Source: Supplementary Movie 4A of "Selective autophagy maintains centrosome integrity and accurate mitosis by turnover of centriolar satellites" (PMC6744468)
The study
The authors use siRNA to deplete autophagy proteins (ULK1, ATG7 or ATG5) in cultured human U2OS osteosarcoma cells, and test what this does to centrosomes, cell division and the fate of the cells afterwards.

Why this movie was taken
It belongs to a set of longer live recordings that compare control cells with autophagy-depleted cells. This one is labelled siCTRL, meaning cells treated with a non-targeting control siRNA. The cells stably express H2B-GFP (green, marks chromatin) and mRFP-α-tubulin, but only the GFP and DIC channels were recorded in these experiments, to limit light damage. This file is a single panel that appears to show the GFP channel alone. The printed clock gives minutes relative to nuclear-envelope breakdown (time 0) and runs from -10 to 235 min; 50 frames over this span is about 5 min per frame. The scale bar is probably 10 µm (value given for the matching figure, not printed in the movie).

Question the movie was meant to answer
How does the chromatin behave before, during and after division in a control cell, as a reference for the depleted cells?

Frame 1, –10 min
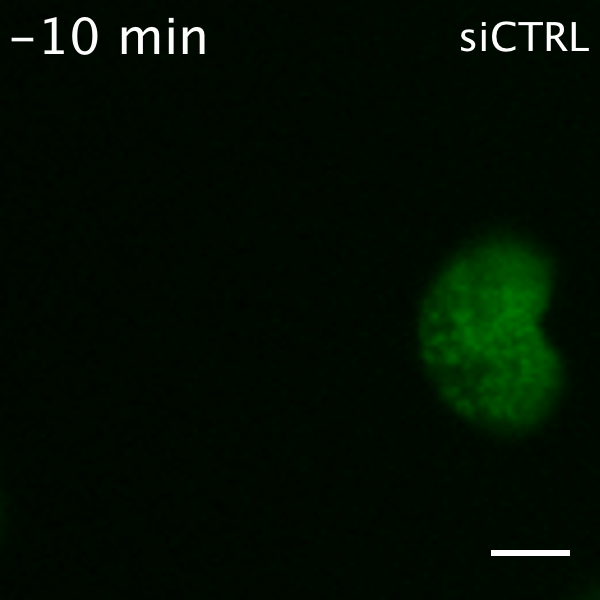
This U2OS cell is about to divide, and 10 minutes before its nuclear envelope breaks down it is most likely in prophase. Its chromatin is visible because H2B-GFP is built into nucleosomes; the cytoplasm, envelope, centrosomes and spindle are unseen in this channel. In human cells generally, rising cyclin B–CDK1 activity and condensin compact the duplicated DNA while the two centrosomes separate. Once the envelope opens, spindle microtubules capture kinetochores, and the checkpoint delays anaphase until the chromosomes are attached. Extra or faulty centrosomes can disturb this by making multipolar spindles or misattached chromosomes. The study asks whether losing autophagy proteins does so, and this control cell, with autophagy left intact, shows what ordinary division and its aftermath look like.

The chromatin still fills one large nucleus with a fairly sharp border, about 25 µm long if the bar is 10 µm, so the envelope is probably intact. Its coarse grains and short clumps fit early condensation, but no separate chromosomes can be resolved, and without the clock a late G2 nucleus could look similar. The deep notch on one side may be where centrosomes and their microtubules press on the envelope, but that is a guess, since U2OS nuclei are often indented.

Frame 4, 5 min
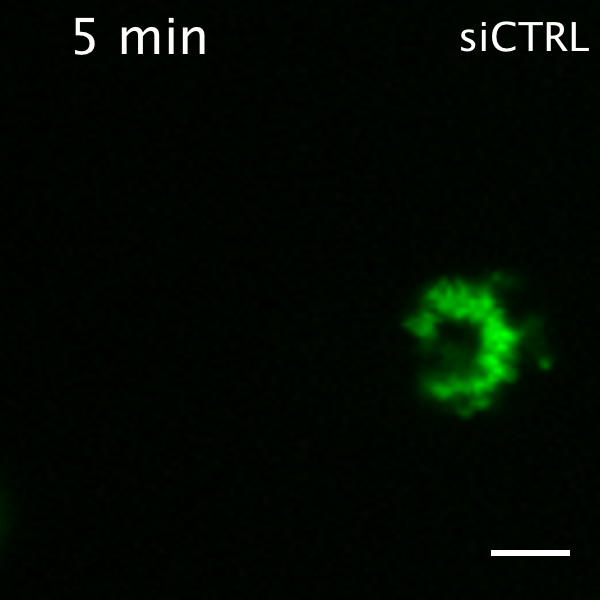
The cell has gone from prophase into prometaphase, and its chromosomes are gathering into an open ring, probably around a young spindle. Condensation sharpened up to breakdown: the grainy chromatin resolved into short, separate threads by 0 min while still keeping a nuclear outline. The largest change came in the next 5 minutes, when that outline vanished and the chromosomes drew inward. Their brighter H2B-GFP fits denser packing, though rounding or focus may add to it.

In other human cells, microtubules fill the centre of such a ring while chromokinesins push chromosome arms outward, exposing kinetochores for capture. The nearly empty middle and outward-projecting arms here fit that, but a monopolar spindle could also make a ring. A small piece of chromatin outside it is probably a chromosome not yet gathered in, common this early.

The original notch smoothed out and another formed opposite, so the earlier centrosome guess is weakened.

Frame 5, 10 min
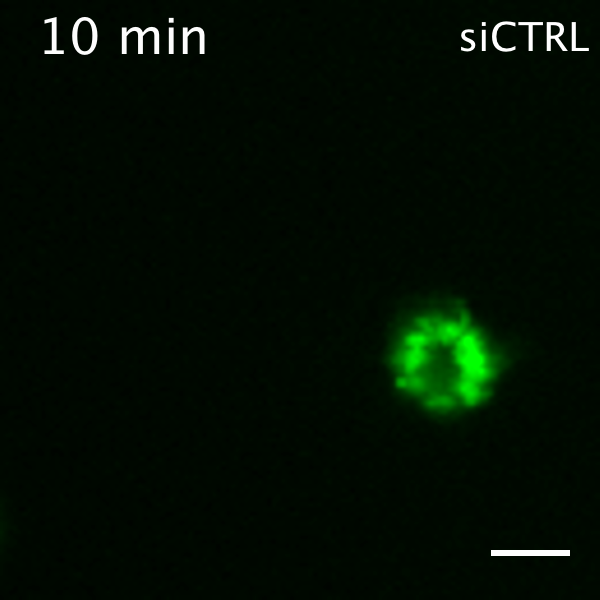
The chromosomes are still in prometaphase, but the cell has drawn them into a smaller, closed ring, as expected if more kinetochores have been captured and are being pulled toward the spindle. The gap on one side has filled in, and the ring's longest width has dropped from about 18 to 14 µm, if the bar is 10 µm. Stronger H2B-GFP along two sides suggests that chromosomes are crowding together there, though more of them lying in focus would look the same.

The outlying chromatin is no longer visible. It may have been brought in by motors such as dynein or CENP-E, or it may have left the focal plane.

The centre stays mostly clear, which fits a bipolar spindle seen roughly end-on, with its microtubules running through the hole. A monopolar spindle is still not excluded. No flat plate seen edge-on and no separation is visible, so the checkpoint is probably still holding back anaphase.

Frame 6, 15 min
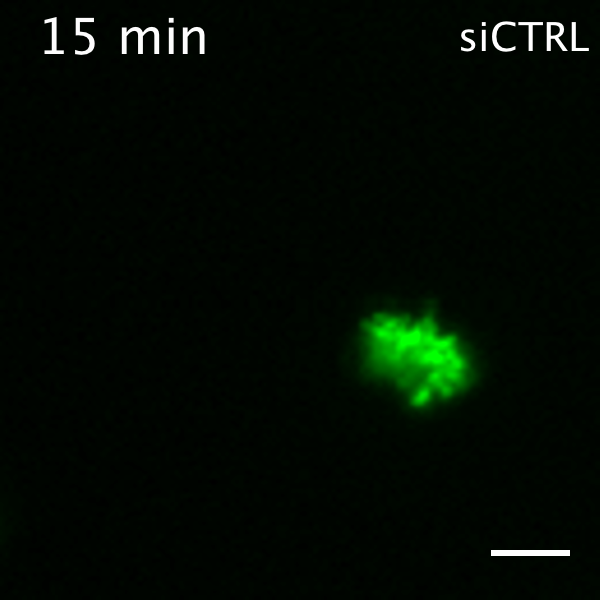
The cell is still in prometaphase, with its chromosomes gathering into a broad group while the spindle probably tips over. In 5 minutes the open ring has given way to a broad, slightly curved band still about 14 µm long, if the bar is 10 µm. One side is crisp, with short chromosome arms jutting out, and the other is hazy, as expected if a tilted disc of chromosomes runs out of the focal plane.

Two processes could have closed the hole: chromosomes moving into the spindle's centre, or the ring turning away from an end-on view. Both may contribute. In other human cells, dynein at the cortex pulls on astral microtubules to turn the spindle parallel to the substrate. The chromatin also shifted by 3–4 µm, but this is weak evidence for such pulling: about 1 µm of it is displacement of the whole field, and the paired transmitted-light movie of this cell (Movie 4B) shows it pulling in its edges as it rounds, which would carry the chromosomes along.

A band favours a bipolar spindle over a monopolar one, without proving it. The ragged edges suggest incomplete alignment, and no sister chromatids have visibly separated.

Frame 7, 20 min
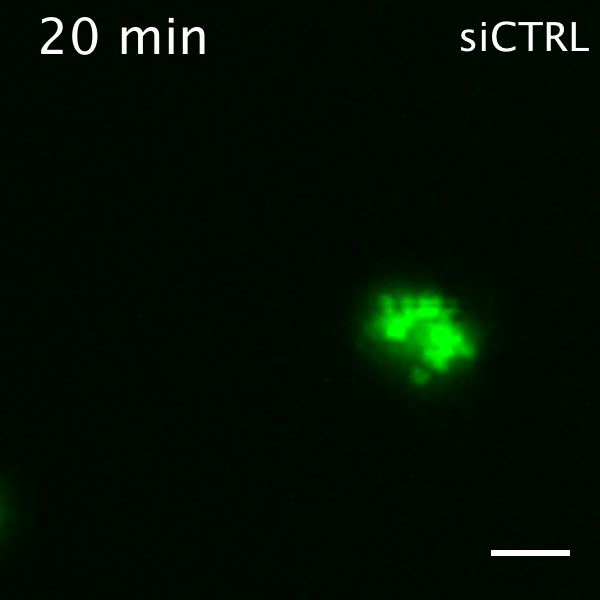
The cell is still in prometaphase: its chromosomes have not settled into a flat plate. They now form a horseshoe about 13 µm across, if the bar is 10 µm, with two dense lobes joined by a fringe of outward-pointing arms around a dimmer centre. This looks like the earlier ring seen at a tilt, so the spindle is probably still turning and the band at 15 min was partly a matter of viewing angle. The whole set has shifted another 2–3 µm. The paired transmitted-light movie (Movie 4B) shows the cell drawing up sharply from a teardrop toward a ball in these 5 minutes, so rounding could account for this shift without any pull on the spindle. Rounding itself would give the turning spindle more room.

The two lobes are not separating sister sets, because chromatin still connects them. A bent plate on a multipolar spindle could look similar. The knob at the band's end now lies apart and dimmer, probably as an unaligned chromosome or one partly out of focus. If its kinetochores are unattached, the checkpoint would still be holding back anaphase.

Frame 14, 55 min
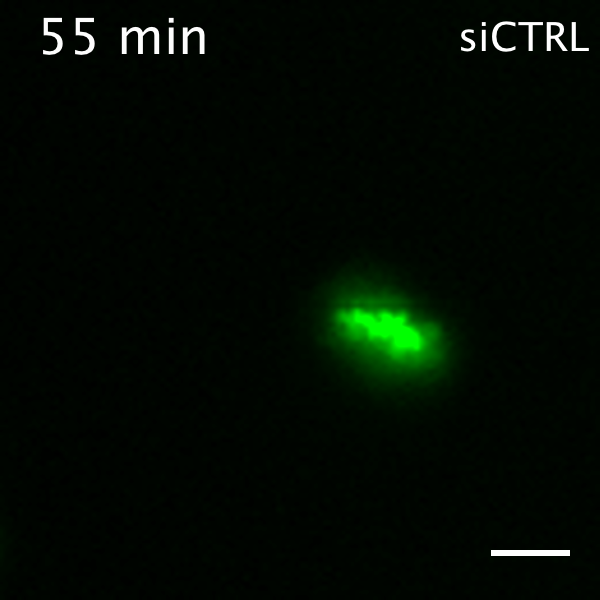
The cell has probably brought most chromosomes to the spindle equator and is at or close to metaphase, after a slow prometaphase. The outlying chromatin stayed apart until at least 30 min, fitting a late-aligning chromosome, and was no longer distinguishable by 40 min, either gathered in or out of focus. The chromosomes then formed a broad, ragged mass with arms sticking out. This narrowed step by step, from about 7 µm across at 40 min to about 5 µm at 55 min, leaving a band whose bright core is about 11 µm long and 3–4 µm thick, if the bar is 10 µm.

A single narrow plate makes a monopolar spindle much less likely. Final alignment and turning of the spindle to an edge-on view could both have narrowed it; haze along both sides suggests that some chromatin still lies out of focus.

No sister sets have visibly separated. Mitosis timing varies between cultured lines: HEK293T cells take about 50 min from breakdown to anaphase (PMC9343455), and a siSCR control cell in this study separated its chromatids between 45 and 50 min. This cell is already beyond that, so late attachment has probably kept the checkpoint active longer here, even with autophagy intact.

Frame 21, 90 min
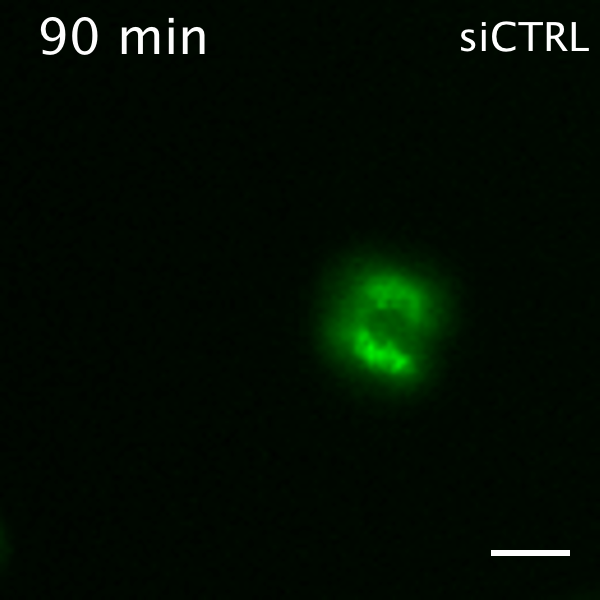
The cell has very probably entered anaphase: its sister chromatids now form two groups about 7 µm apart, if the bar is 10 µm. For about 30 minutes the plate held together but stayed ragged and shifted slightly, becoming straightest and thinnest at 85 min. It then split within 5 minutes. This slow wait and fast switch fits the checkpoint releasing APC/C–Cdc20, which has securin destroyed so that separase can cut cohesin.

The two groups parted roughly across the old plate, with little between them, supporting a bipolar spindle. A plate tipped back into a ring could look similar, but it should keep its old length along the plate axis, and each group is shorter. Each is also dimmer, as expected from half the chromatin, though the hazier group is probably out of focus on a tilted spindle.

That group curves back toward the middle at one edge, probably as trailing arms; a lagging chromosome cannot be excluded. Anaphase here is late beside the siSCR control cell in the same study, which separated its chromatids between 45 and 50 min, so control cells vary widely.

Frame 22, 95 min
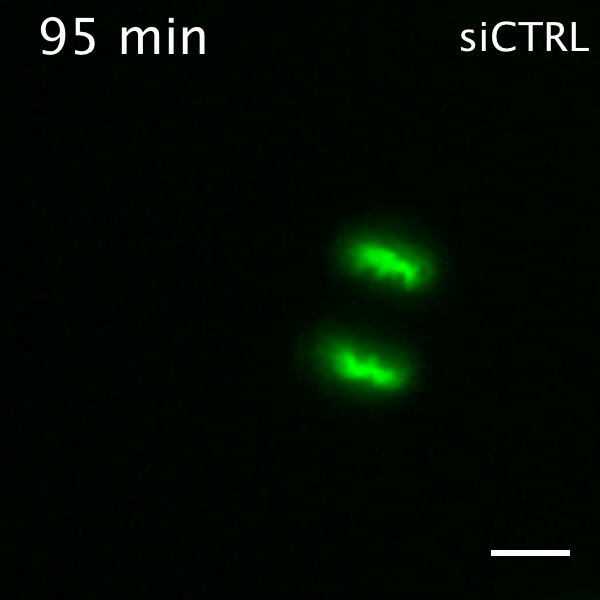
The cell is now clearly in anaphase, probably late, and a bipolar spindle has drawn its sister chromatids into two compact, nearly parallel sets. Their centres have moved from about 7–8 to 13–14 µm apart, if the bar is 10 µm. Shortening kinetochore fibres pull chromatids poleward (anaphase A), while midzone sliding and cortical pulling lengthen the spindle (anaphase B). A gap this wide suggests B contributes, but the poles are unseen.

Short arms point inward from both sets, as expected when kinetochores lead and arms trail through the cytoplasm. No bridge or lagging chromosome is visible between them, so the curved edge at 90 min was probably trailing arms or tilt. Both sets now shine brightly, fitting a spindle lying level in focus, perhaps with late-anaphase compaction.

Each set is about 10 µm long, so my length argument against a tipped plate at 90 min was weak; anaphase onset is safely placed only between 85 and 95 min.

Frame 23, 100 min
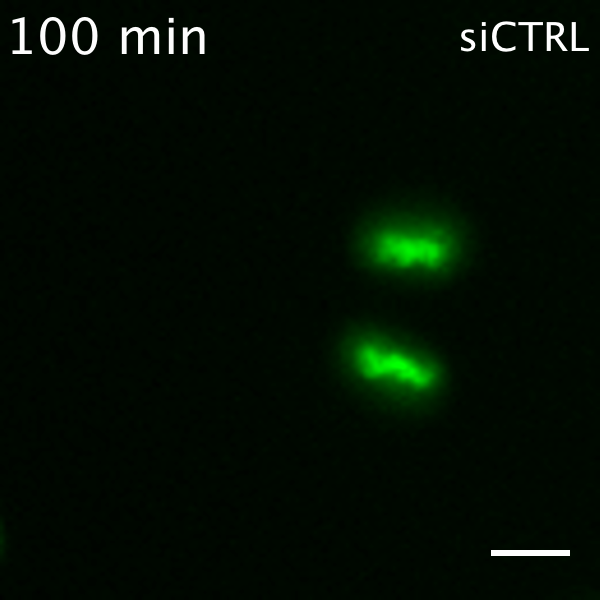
The cell is probably finishing anaphase and moving into telophase, because its sister sets have nearly stopped separating. Their centres gained only 1–2 µm, to roughly 15 µm if the bar is 10 µm, after about 6 µm in the previous 5 minutes. This fits kinetochore fibres that have finished shortening and a spindle close to its final length.

The inward-pointing arms are shorter and blunter, so the trailing arms have probably been drawn in. In other human cells, BAF then crosslinks the chromosome surface so that one envelope forms around each set, but no envelope protein is labelled here. The set that looks softer and thicker could be starting to decondense, though tilt or focus is as likely, since its partner stays crisp.

The sets are no longer parallel, and they moved about 3 µm sideways together, roughly half of it with the whole field. Cytokinesis probably supplies some of the rest: the paired transmitted-light movie (Movie 4B) shows the cell just drawn in at its waist at 95 min and deeply furrowed between the sets now. The space between them stays free of visible chromatin, supporting clean segregation.

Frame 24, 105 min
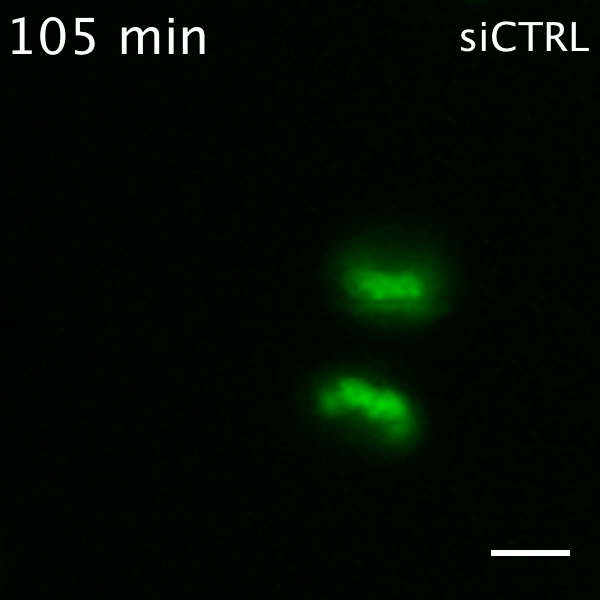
The cell has essentially stopped separating its sister chromatids and is probably in telophase: the two sets stay about 15 µm apart, if the bar is 10 µm. The spindle has probably finished elongating, and what remains is to finish dividing the cytoplasm and to rebuild the nuclei. The first is well advanced: in the paired transmitted-light movie (Movie 4B) the cell is pinched into two lobes, with one chromatin set in each. The actomyosin ring that does this in other animal cells is not labelled.

The more distinct set now bends its ends away from its sister. In other human cells, late chromatin masses often curve around the spindle pole in this way, because kinetochores are gathered toward it. This set's arms also merge into a smoother, dimmer mass, fitting early decondensation, but its partner is dimmer with a wide haze, so defocus probably contributes. The faint stripe beside that partner runs parallel to it, so it is probably an optical fringe, not a chromatin bridge.

Both sets travelled about 6 µm together, roughly half of it with the whole field, so the joint travel says little about forces inside the cell.

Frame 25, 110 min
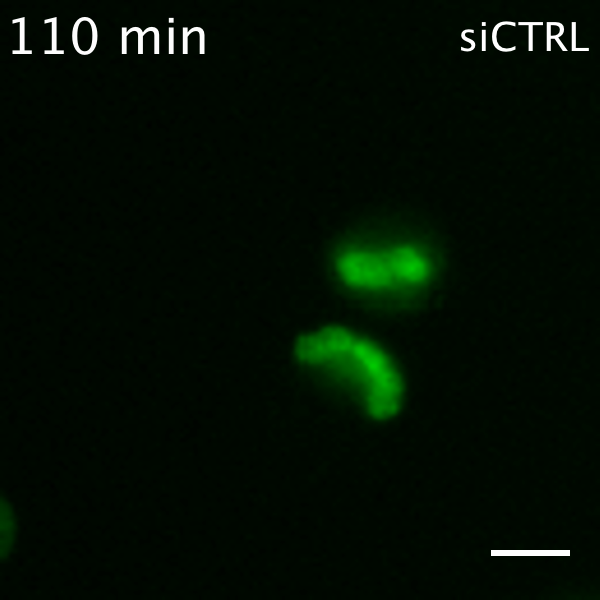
The cell is in telophase, and its two chromatin sets are probably becoming daughter nuclei. Their edges are smoother and their ends blunt and rounded, with almost no separate arms left. One set has thickened and the other has lengthened into a deep crescent. This fits chromatids fusing into one mass per daughter as condensation relaxes and envelopes form, although a focus change, suggested by sharper edges and a neighbouring nucleus newly visible, could explain part of it.

The crescent opens away from its sister, strengthening the idea that chromatin wraps around the spindle pole; haze in its hollow suggests a bowl partly out of focus.

The sets have also come closer, from about 15 to 13 µm between centres if the bar is 10 µm. In the paired transmitted-light movie (Movie 4B) a bright border now runs between the daughters, and the one holding the crescent has flattened while its sister is still rounded. Flattening of that daughter could open the crescent out and let the nuclei drift back together once the spindle no longer holds them apart, but tilt could also shorten this distance. No bridge joins them.

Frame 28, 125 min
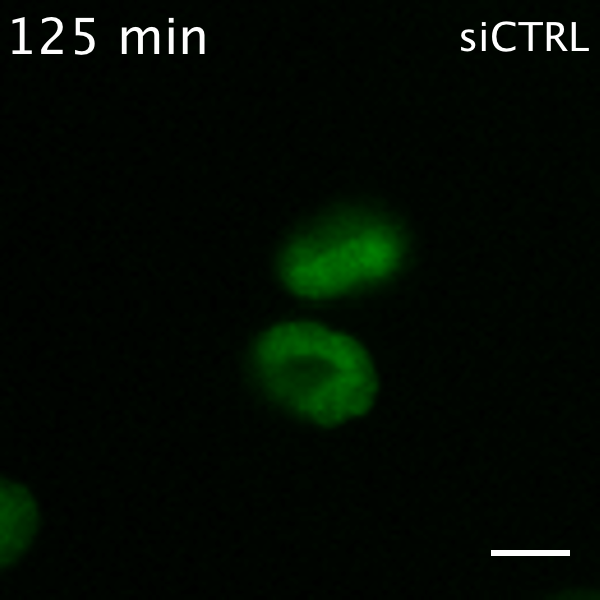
The daughter chromatin masses are probably decondensing into early G1 nuclei. Each keeps spreading while its H2B-GFP dims toward that of the neighbouring nucleus, which argues against bleaching alone. In other human cells, falling CDK1 activity lets phosphatases reverse mitotic changes, and nuclear import swells the nucleus once its envelope has sealed.

Most visible change came after 115 min. The crescent thickened and filled its open side until it became an oval, about 16 by 13 µm if the bar is 10 µm, around a dim centre. Its sister broadened too, with haze suggesting a side out of focus. The dim centre is probably the hollow of a bowl once wrapped around the spindle pole, now turned or flattened into view; a true doughnut-shaped nucleus is also possible.

Both daughters drifted about 5 µm together while the neighbour shifted oppositely, so stage movement alone cannot explain this drift. Their centres are again about 15 µm apart, so the approach at 110 min was probably partly shape or tilt. No bridge or micronucleus is visible.

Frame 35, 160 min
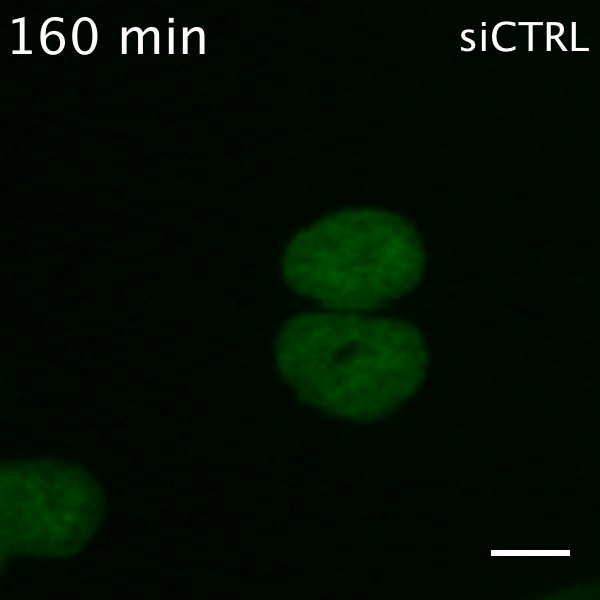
Both daughters are now probably in early G1, with nuclei that have spread into smooth-edged ovals of similar size, about 18–19 by 13–14 µm if the bar is 10 µm. Most of the change came by 140 min: the hazy daughter became sharp all round, as expected if it flattened onto the substrate, and slower enlargement followed. H2B-GFP is now dim and finely mottled, much like the neighbouring nucleus, so decondensation is largely complete.

The dim centre shrank to a slit in one nucleus, and its sister briefly showed a similar slit. Matching hollows support bowls left around the two spindle poles and closing as the nuclei swell. The persistent slit could be a lasting infolding or small hole; a nucleolus, which excludes H2B, is less likely given its continuity.

The nuclei moved together and flattened along their facing sides, leaving under 1 µm between them. They belong to two daughters pressed together, not to one binucleate cell: in the paired transmitted-light movie (Movie 4B) both have flattened, and a bright cell border runs between the nuclei. Whether a thin cytoplasmic link still joins the daughters cannot be told. No micronucleus or chromatin bridge is visible.

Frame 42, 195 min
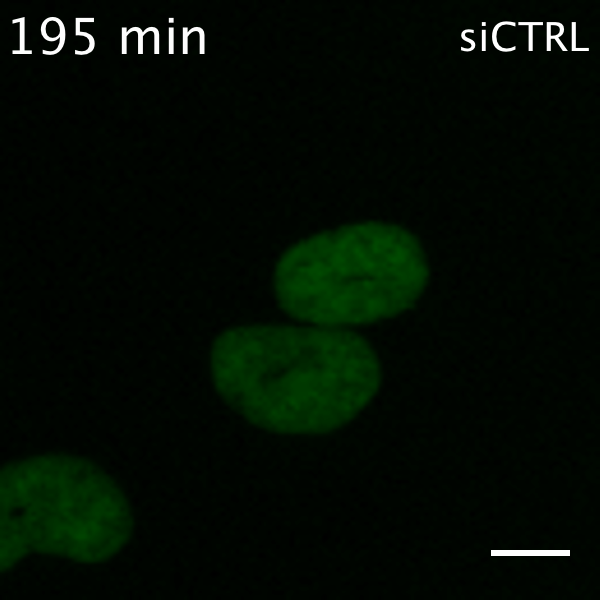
The daughters are settling into G1, and their nuclei are now sliding past each other. The larger nucleus has shifted about 7 µm sideways relative to its sister, if the bar is 10 µm. It did so in two bursts, about 3 µm by 170 min and another 3 µm after 185 min, with little movement between. The cell border seen between the nuclei in the paired transmitted-light movie (Movie 4B) means that two separate, respreading daughters are shearing along their contact. Actomyosin-driven crawling could do this, or microtubule motors acting on each nucleus. The nuclei remain less than about 1 µm apart.

Both nuclei have lengthened by roughly 2 µm with little change in width, fitting slow flattening or continued import-driven growth; together they cover about 13% more area than at 160 min. H2B-GFP stays dim and mottled, so decondensation has nearly levelled off.

The larger nucleus's slit has become a longer, shallower groove, and its sister has shown a thin slit since about 180 min. My picture of hollows simply closing was therefore too simple: lasting envelope folds now seem likelier, though reforming nucleoli could contribute. No micronucleus or bridge is visible.

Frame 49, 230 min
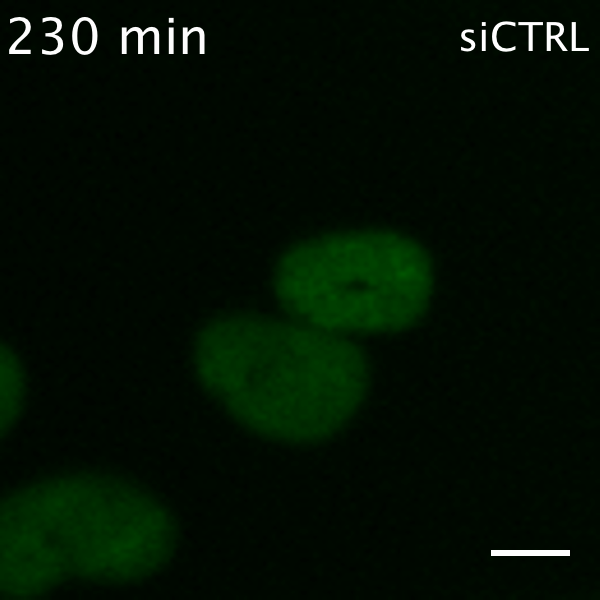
The two daughters are in early G1, about 2 h 20 min after anaphase, and their nuclei are turning while they still grow slowly. Both have rotated the same way, by roughly 10–15°, mostly after 205 min, while their facing sides stayed nearly parallel. The sliding of my last note has slowed to about 2 µm or less, if the bar is 10 µm. A cell border still lies between the nuclei in the paired transmitted-light movie (Movie 4B), so these are two daughters in contact; crawling through actomyosin, or microtubule motors acting on each envelope, could turn them.

Nuclear area had grown by about 7% by 225 min, after about 13% over the previous 35 minutes, so swelling or flattening is slowing but has not stopped. The smoother chromatin now is mainly defocus; sharp mottling was present at 225 min.

The smaller nucleus's slit had opened by 205 min into a lens-shaped gap 4–5 µm long when in focus, persisting through focus changes. In transmitted light it is only slightly darker than the nucleus around it, whereas the larger nucleus holds rounder, much darker bodies, probably nucleoli, that hardly dent its H2B-GFP. A fold or small hole is therefore likelier than a nucleolus. No micronucleus or bridge is visible.

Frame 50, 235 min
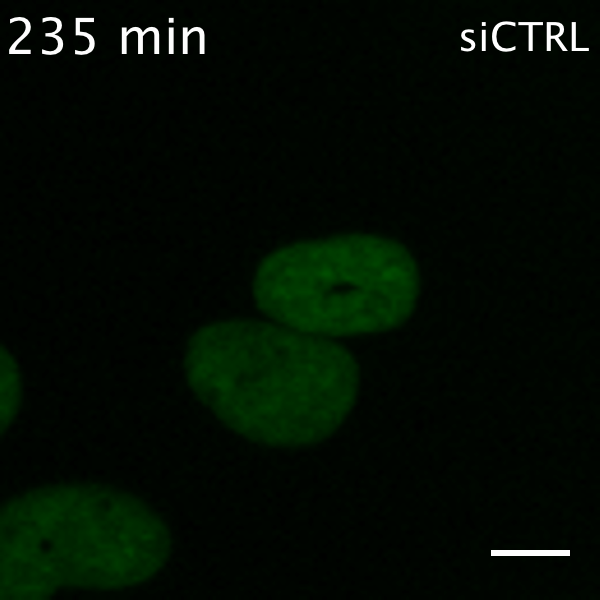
The daughters remain in early G1, and their chromatin has not measurably changed. The fine mottling has returned in both nuclei and in the neighbour together, so the smoothness at 230 min was defocus. The apparent 1 µm gain in the smaller nucleus's length may be partly focus too. This nucleus moved about 2 µm and its sister just over 1 µm, if the bar is 10 µm; stage drift probably explains the part shared with the neighbours, and a little cell or nuclear movement the rest.

The smaller nucleus's gap is now crisp, nearly 5 µm long with pointed ends. Its H2B-GFP falls to about a fifth of the surrounding level, much as in the neighbour's dark spot, so depth alone does not separate them, but that spot is round. The pointed shape, together with the gap's weak contrast in the paired transmitted-light movie (Movie 4B), still favours a fold or small hole, though a nucleolus remains possible.

This control cell was slow to reach anaphase, yet segregated its chromosomes in two compact sets and formed two nuclei with no visible bridge or micronucleus. Movie 4B shows that its cytoplasm divided too. Final severing of the daughters and out-of-plane fragments remain unseen.

